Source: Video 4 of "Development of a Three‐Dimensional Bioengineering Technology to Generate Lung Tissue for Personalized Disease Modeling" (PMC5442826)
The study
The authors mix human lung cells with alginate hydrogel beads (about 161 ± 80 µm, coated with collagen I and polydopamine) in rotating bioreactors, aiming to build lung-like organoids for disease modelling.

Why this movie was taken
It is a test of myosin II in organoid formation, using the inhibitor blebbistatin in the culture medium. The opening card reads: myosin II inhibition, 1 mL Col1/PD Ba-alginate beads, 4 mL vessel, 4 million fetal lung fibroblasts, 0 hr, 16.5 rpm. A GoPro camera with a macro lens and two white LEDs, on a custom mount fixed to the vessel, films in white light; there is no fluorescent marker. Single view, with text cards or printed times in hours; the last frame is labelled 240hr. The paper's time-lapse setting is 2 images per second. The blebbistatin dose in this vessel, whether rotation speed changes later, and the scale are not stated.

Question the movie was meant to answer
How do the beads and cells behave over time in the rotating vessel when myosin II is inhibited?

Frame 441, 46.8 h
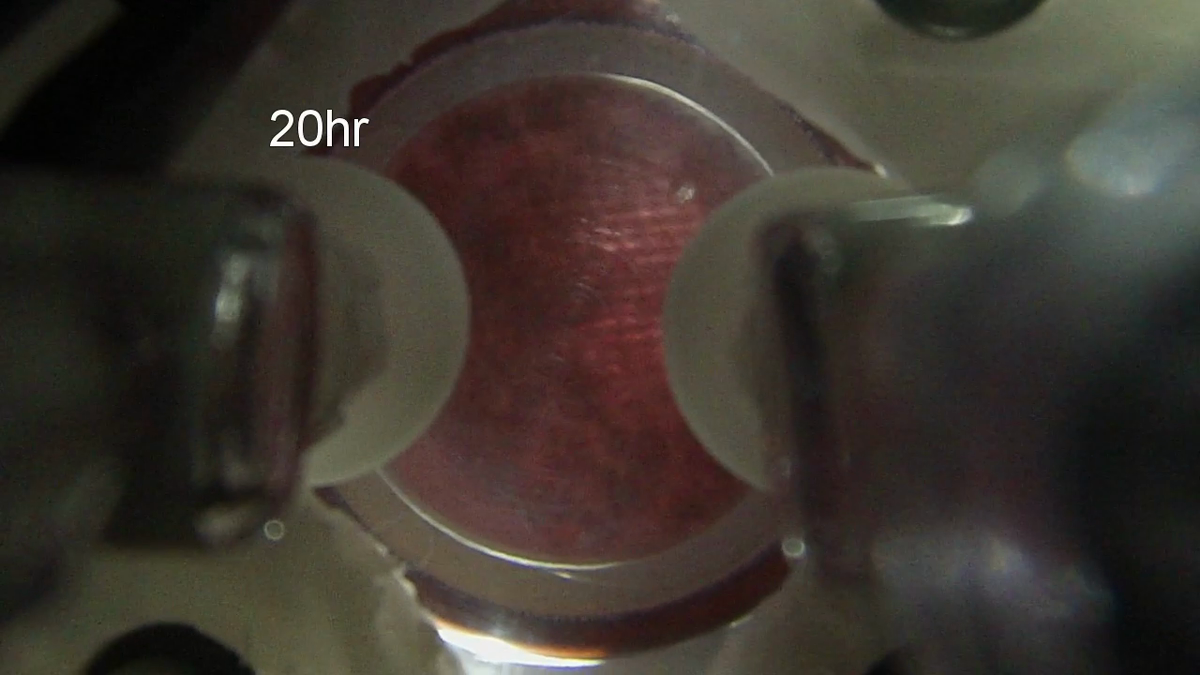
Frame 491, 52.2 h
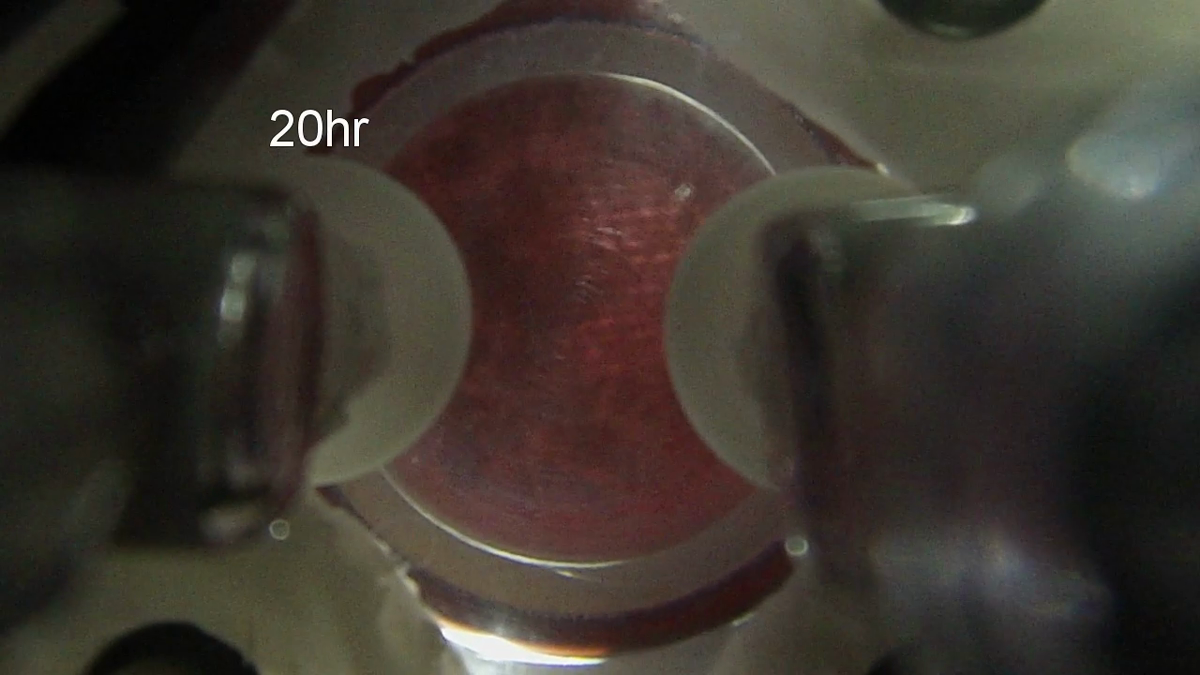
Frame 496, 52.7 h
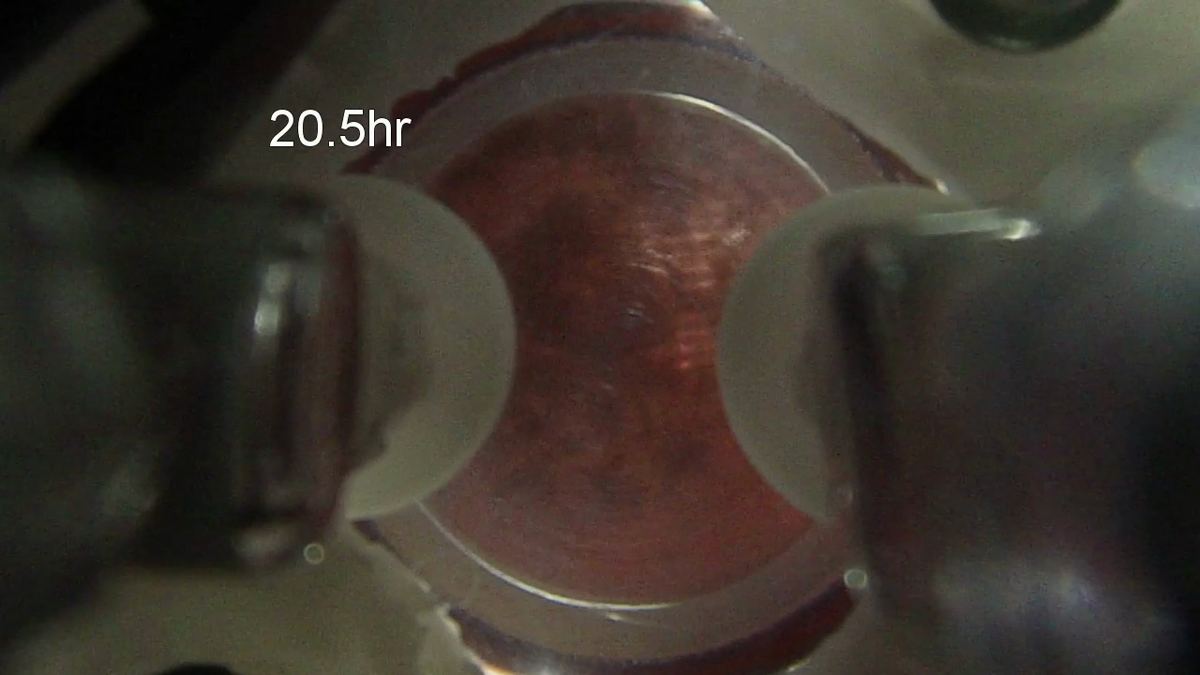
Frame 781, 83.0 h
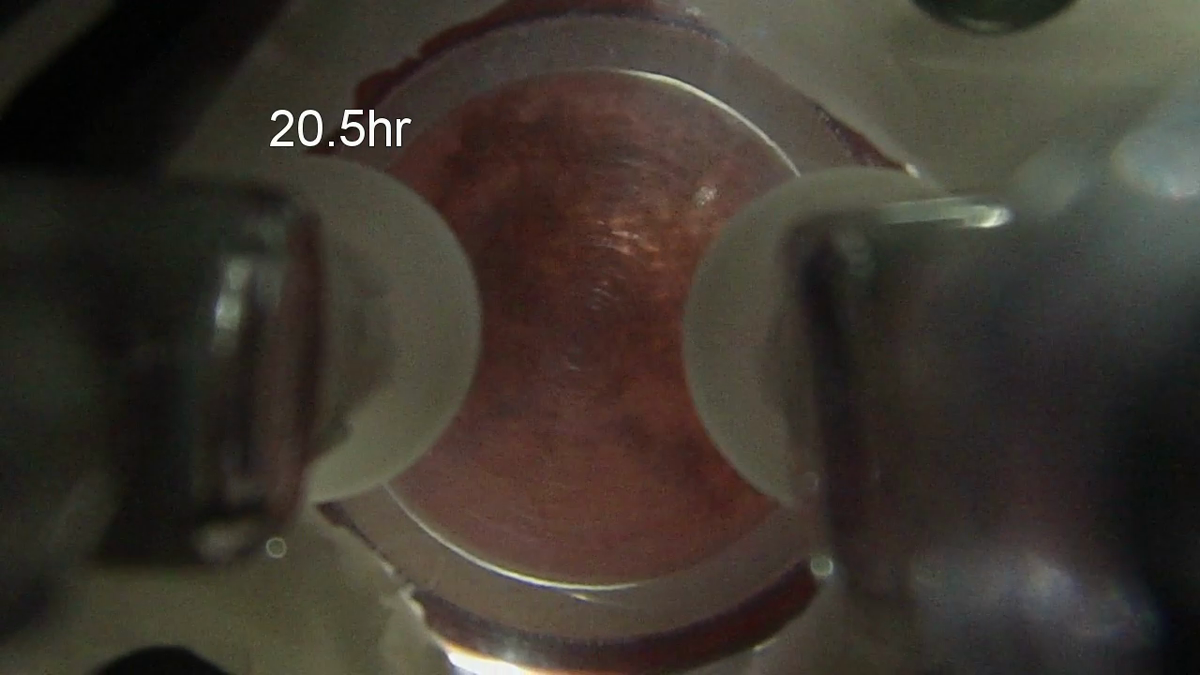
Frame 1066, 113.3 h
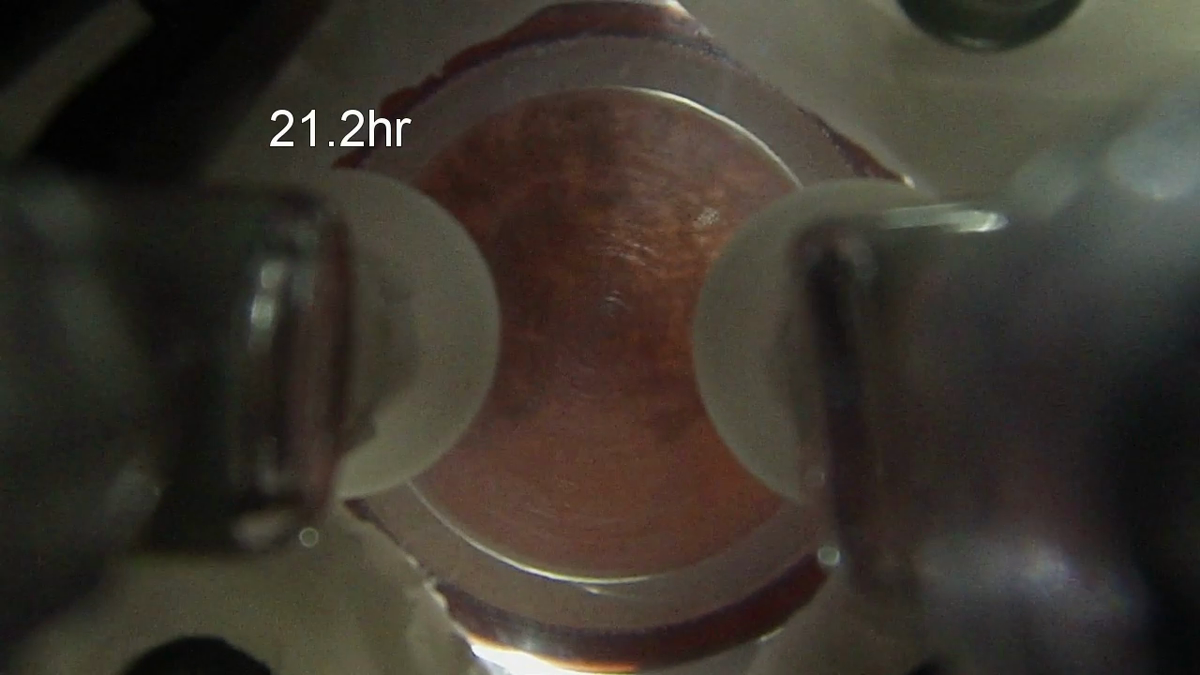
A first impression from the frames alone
Circulating bead clusters are arrested within about 40 minutes while blebbistatin is still present. Frames: at 20.5 hr dark clumps sweep the lower rim once per turn beside a body that keeps its place. At 21.2 hr the lower vessel stays clear and the whole mottled pattern holds through several turns. Established: integrin attachment and actin-driven spreading need myosin II less than contraction does, and blebbistatin loses activity in blue light. Inference: the system passes from flowing to immobilised without visible tightening, which separates capture from compaction. The switch looks abrupt, as if linked clusters crossed a threshold and jammed or anchored. The cause could be fibroblast adhesion, sticky polydopamine, wedging, or partial loss of the drug under the white LEDs.

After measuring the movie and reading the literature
Drug-treated bead clumps stop drifting in turning vessel
In the one slowly turning vessel filmed with a drug that blocks cell contraction, loose clumps of cell-coated beads still drifted in all clips labelled 20 and 20.5 hours, but in every clip from 21.2 to 30.9 hours all visible material turned rigidly with the vessel; why is untested.

What cannot be tested comes first. There is one drug-treated vessel and one event; no cell-free beads, no drug-free vessel at the same hours, no check that the drug was active, and no film of the moment of arrest. The cause is therefore open.

The observation itself holds. The camera rides on the rotating vessel, so beads that fall freely cross the picture once per turn, and beads that are held look still. At 20.5 hr dark clumps cross the lower rim each turn. At 21.2 hr the rim stays clear and the mottled pattern does not change. The vessel had not stopped: the camera mount sags once per turn with the same 42-frame period before and after, and 4.2 times faster at 16.5 rpm. Clusters move in 4 of 4 clips at 20-20.5 hr and in 0 of 5 from 21.2 to 30.9 hr. Motion falls from 4.1 and 3.2 to 1.3-1.6, against 8.6 for the loose body at 240 hr, and the drop survives removing the glare sector. Moving dark area on the lower rim falls from 12-31% to about 1%.

The abrupt switch from flow is less sure. Part of the layout was already still at 20.5 hr. That raw correlation (0.76-0.77) is inflated by fixed lighting; with the 20 hr layers removed it is 0.59. This favours late clusters joining material already held. Against it, moving area does not fall steadily within the last 20.5 hr clip, so a sudden final step remains possible.

No tightening is resolved: the dark share of the still layer is 0.171 at 21.2 hr and 0.169 at 30.9 hr. The material stays up when inverted, so something holds it. Cells, sticky coating and wedging look alike here. The speed was cut from 16.5 to 4 rpm and the vessel briefly stopped at 20 hr, which confounds time with slower flow and handling.

The one drug-free vessel measured moves at 5 of 5 times to 13 hr, but it ends too early and its card lists fewer cells. The paper says of this video only that contraction was slowed or stopped, plots the drug only in wells, and shows cell bridges between beads elsewhere.

Published work cuts against the simple story: strong blebbistatin removes focal complexes in fibroblasts, and the drug decays and precipitates. Arrest was not permanent: the layout differs at 48 hr and the body moves at 240 hr. Separating capture from contraction is a hypothesis from one vessel.

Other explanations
1. Speed change and handling (about 22%). Speed was cut from 16.5 to 4 rpm at 20 hr, and the vessel was stopped at the start of that clip. Low speed favours grouped flow. Medium colour shifts red to brown, so gas, pH or temperature may have been changing, though neutral ports and exposure shift too. Against: the 4 rpm drug-free bolus moves in 5 of 5 times to 13 hr, unmatched.
2. Passive sticking or wedging of coated beads, no cell action (about 15%). For: sticky coating, flat vessel. Suppl. Fig. 3 (beads without mesenchymal cells failed to aggregate) does not test wall sticking.
3. Sudden jamming of the last mobile part (about 7%). For: no steady decline in moving area before the gap. Against: part of the layout was already still.
4. Drug lost to light or precipitation (about 5%). For: PMC4886532. Against: no shrinkage resolved to 30.9 hr.
5. Stopped vessel, drift or repeated frames (about 1%). Excluded by the wobble in every later clip.

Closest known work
Nearest opened: PMC5442826, the source. Same: vessel, beads, fibroblasts, cell-made bead bridges, contraction blocked by the drug. Left as new: the measured change from drifting to rigid turning between 20.5 and 21.2 hr, in 1 vessel. PMC3396643 (passages opened): 100 uM blebbistatin removes mature focal adhesions and focal complexes in fibroblasts, which goes against the reader's premise that attachment is largely spared; dose and surface differ. PMC4886532 (passages opened): blebbistatin light loss, precipitation and surface sticking; no beads or aggregates. PMC13582311 (not opened, abstract opening only): cell-laden microcarriers over-aggregate. PMC12386929 (not opened, abstract opening only): loss of myosin II activity disassembles focal adhesions. Nine searches of open titles and abstracts returned no report of such arrest.

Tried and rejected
Stopped vessel: rejected by the wobble. Registration noise or glare: the drop survives excluding the glare sector. Raw layout correlation as proof of a prior network: downgraded, because fixed lighting gives 0.5-0.6 by itself; 0.59 remains after removing the 20 hr layers. Smooth decline before arrest: not supported by moving area. Medium colour as a pH clock: dropped. Permanent arrest: no, the layout differs at 48 hr and the body moves at 240 hr. First registration script failed and was rewritten.

